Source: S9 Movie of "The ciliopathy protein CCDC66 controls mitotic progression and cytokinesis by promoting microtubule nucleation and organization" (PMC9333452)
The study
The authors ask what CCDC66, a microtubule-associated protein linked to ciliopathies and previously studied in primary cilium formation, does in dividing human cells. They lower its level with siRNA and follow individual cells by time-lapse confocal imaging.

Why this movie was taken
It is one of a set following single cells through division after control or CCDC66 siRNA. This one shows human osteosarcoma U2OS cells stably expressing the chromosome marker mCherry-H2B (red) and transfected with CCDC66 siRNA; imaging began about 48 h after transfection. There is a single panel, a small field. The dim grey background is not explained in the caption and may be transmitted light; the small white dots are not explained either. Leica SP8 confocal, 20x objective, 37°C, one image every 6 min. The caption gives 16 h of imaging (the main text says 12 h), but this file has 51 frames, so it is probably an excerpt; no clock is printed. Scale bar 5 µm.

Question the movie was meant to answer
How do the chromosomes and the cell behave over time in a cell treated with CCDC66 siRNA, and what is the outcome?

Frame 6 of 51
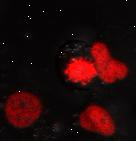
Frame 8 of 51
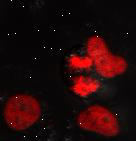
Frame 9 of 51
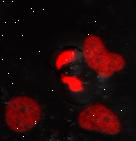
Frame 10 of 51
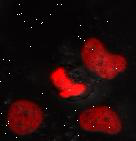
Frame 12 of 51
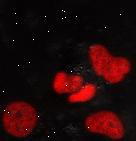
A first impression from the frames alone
Separated chromatid sets come back together within about 12 min of anaphase. Seen: two well-separated H2B masses at frame 8 tighten and tilt at frame 9, then meet in one bent mass at frame 10, before two nuclei resolve at frames 11-13. The neighbours barely move, so this is not field drift. Known: the central spindle and an ingressing furrow normally keep sister sets apart. Inference: the midzone may have failed mechanically or bent, which would give a post-anaphase route to a binucleate cell with no mitotic delay and no visible missegregation. A division axis tipping toward the viewer is the main rival.

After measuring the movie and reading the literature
Separated chromosome sets briefly touch after failed division
In one CCDC66-depleted cell the two separated sets of chromosomes swing into apparent contact within 6 to 12 minutes before forming two neighbouring nuclei, an event the paper already pictures as a failed cell division, and the flat image cannot tell real contact from a tilted cell.

What cannot be tested comes first: this file is a flat image with no tubulin or membrane marker, so real 3D contact and its cause are undecided. One cell shows the event.

That cell separates two sets of chromosomes, and one 6-minute step later the sets touch. Their centres are 25.4 px apart at frame 8, 26.2 at frame 9 and about 17 at frame 10, then 29-31 px by frames 14-16 as two nuclei. Frame 10 is one object at all eight thresholds tried and frame 9 is two at all eight. Against a lasting contact, the bright cores at frames 11-12 are 21-27 px apart at high thresholds, so firm contact is one frame. The centres did not approach between frames 8 and 9, as the reader implied. Neighbours move 4 px or less while the upper set moves about 21 px, and there is no sign of a splice.

The plates are parallel, then form a V, then an L. Chromatin area does not shrink on contact, so they meet mostly edge to edge, which suggests a hinge, as a one-sided or absent furrow would give. But the upper set becomes rounder and then shows a dim lobe, which suggests tilt; about 50 degrees alone would explain the fall. H2B is saturated, and transmitted light is too compressed to show a furrow.

Elsewhere, full re-contact appears in 0 of 5 H2B movies, but only two divisions there are informative. S3 control stays at about 24-27 px over frames 6-13. An S6 bystander falls from 38-39 to 25-26 px, about 35%, over about an hour. So approach as such is ordinary; speed and contact differ. S8 merges by another sequence.

The paper already prints this cell: Fig 3A 'Defect#2' at 30, 36 and 42 min, then two nuclei at 174 min. Its text names furrow regression or failure to form a furrow, and fixed cells show disorganised central spindles and asymmetric furrows. S3 Fig has no class for this event. The authors write that, without a membrane marker, they leave open whether spindles skew from microtubule defects or membrane pushing. The re-contact is pictured, not named or measured, in what I read.

Nearest known: KIF22 mutants, whose masses separate, re-approach and separate again, with cytokinesis failure in a subset. IFT88 loss gives one-sided furrows.

I put hinging with defective cytokinesis at about 50%, tilt alone at 37%. Midzone collapse as the cause of binucleation is an untested inference, 8%.

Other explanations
(1) The division axis tips out of plane and only the projected distance falls, about 37%. For: the upper set becomes rounder (24.8x13.3 to 21.3x18.1 px), then shows a dim right lobe and lower mean than its sister at frames 11-13, equalising at frame 14; bright cores are 21-27 px apart again at frames 11-12; the paper reports spindle misorientation. About 50 degrees of tilt at constant length would give 26.2 to 16.8 px (inference); Methods give a stack of 12 with 1.5 steps, printed as mm, presumably micrometres. Against: total area does not drop and edges stay fairly sharp. (2) Ordinary re-approach of daughters after a normal division, about 10%. For: S6 bystander, about 35% fall. Against: that took about an hour, not 6 min; S3 never touches; the authors score S9 as a cytokinesis defect. (3) Neighbour push or cell shift, about 2%. (4) Splice, drift or segmentation artefact, under 1%.

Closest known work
Nearest: PMC9302971 (opened by keyword), KIF22 mutants in HeLa and RPE1: distance between chromosome masses rises, falls, rises again; cytokinesis failure in a subset. Same distance profile and outcome; differs in being motor mutants, early-anaphase return along the spindle with reduced pole separation, measured in many cells, while here whole plates hinge later. PMC5715026 (opened), IFT88/IFT27 loss: disorganised central spindle and one-sided furrow in live H2B/tubulin cells; the source authors adapted its method; no re-contact in passages read. PMC5177604 (opened): local ECT2 gives unilateral furrows that do not complete division. PMC1853238 (opened, keywords found nothing). PMC6959978 and PMC4557309 (abstracts only): telophase reorientation in epidermis; midzone resilience. Left as new: only the unmeasured hinging into contact after CCDC66 siRNA, in one pictured cell.

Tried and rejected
Field drift (neighbours 4 px or less); splice or repeated frame; contact as a threshold effect (rejected at frame 10, NOT rejected at frames 11-12); stacked sets in projection (area does not fall); furrow in transmitted light (compression blocks); overlap from summed H2B (saturated). The first automatic S6 distances failed where daughters merged with a neighbour; replaced by hand-seeded watershed, with positions read by eye.

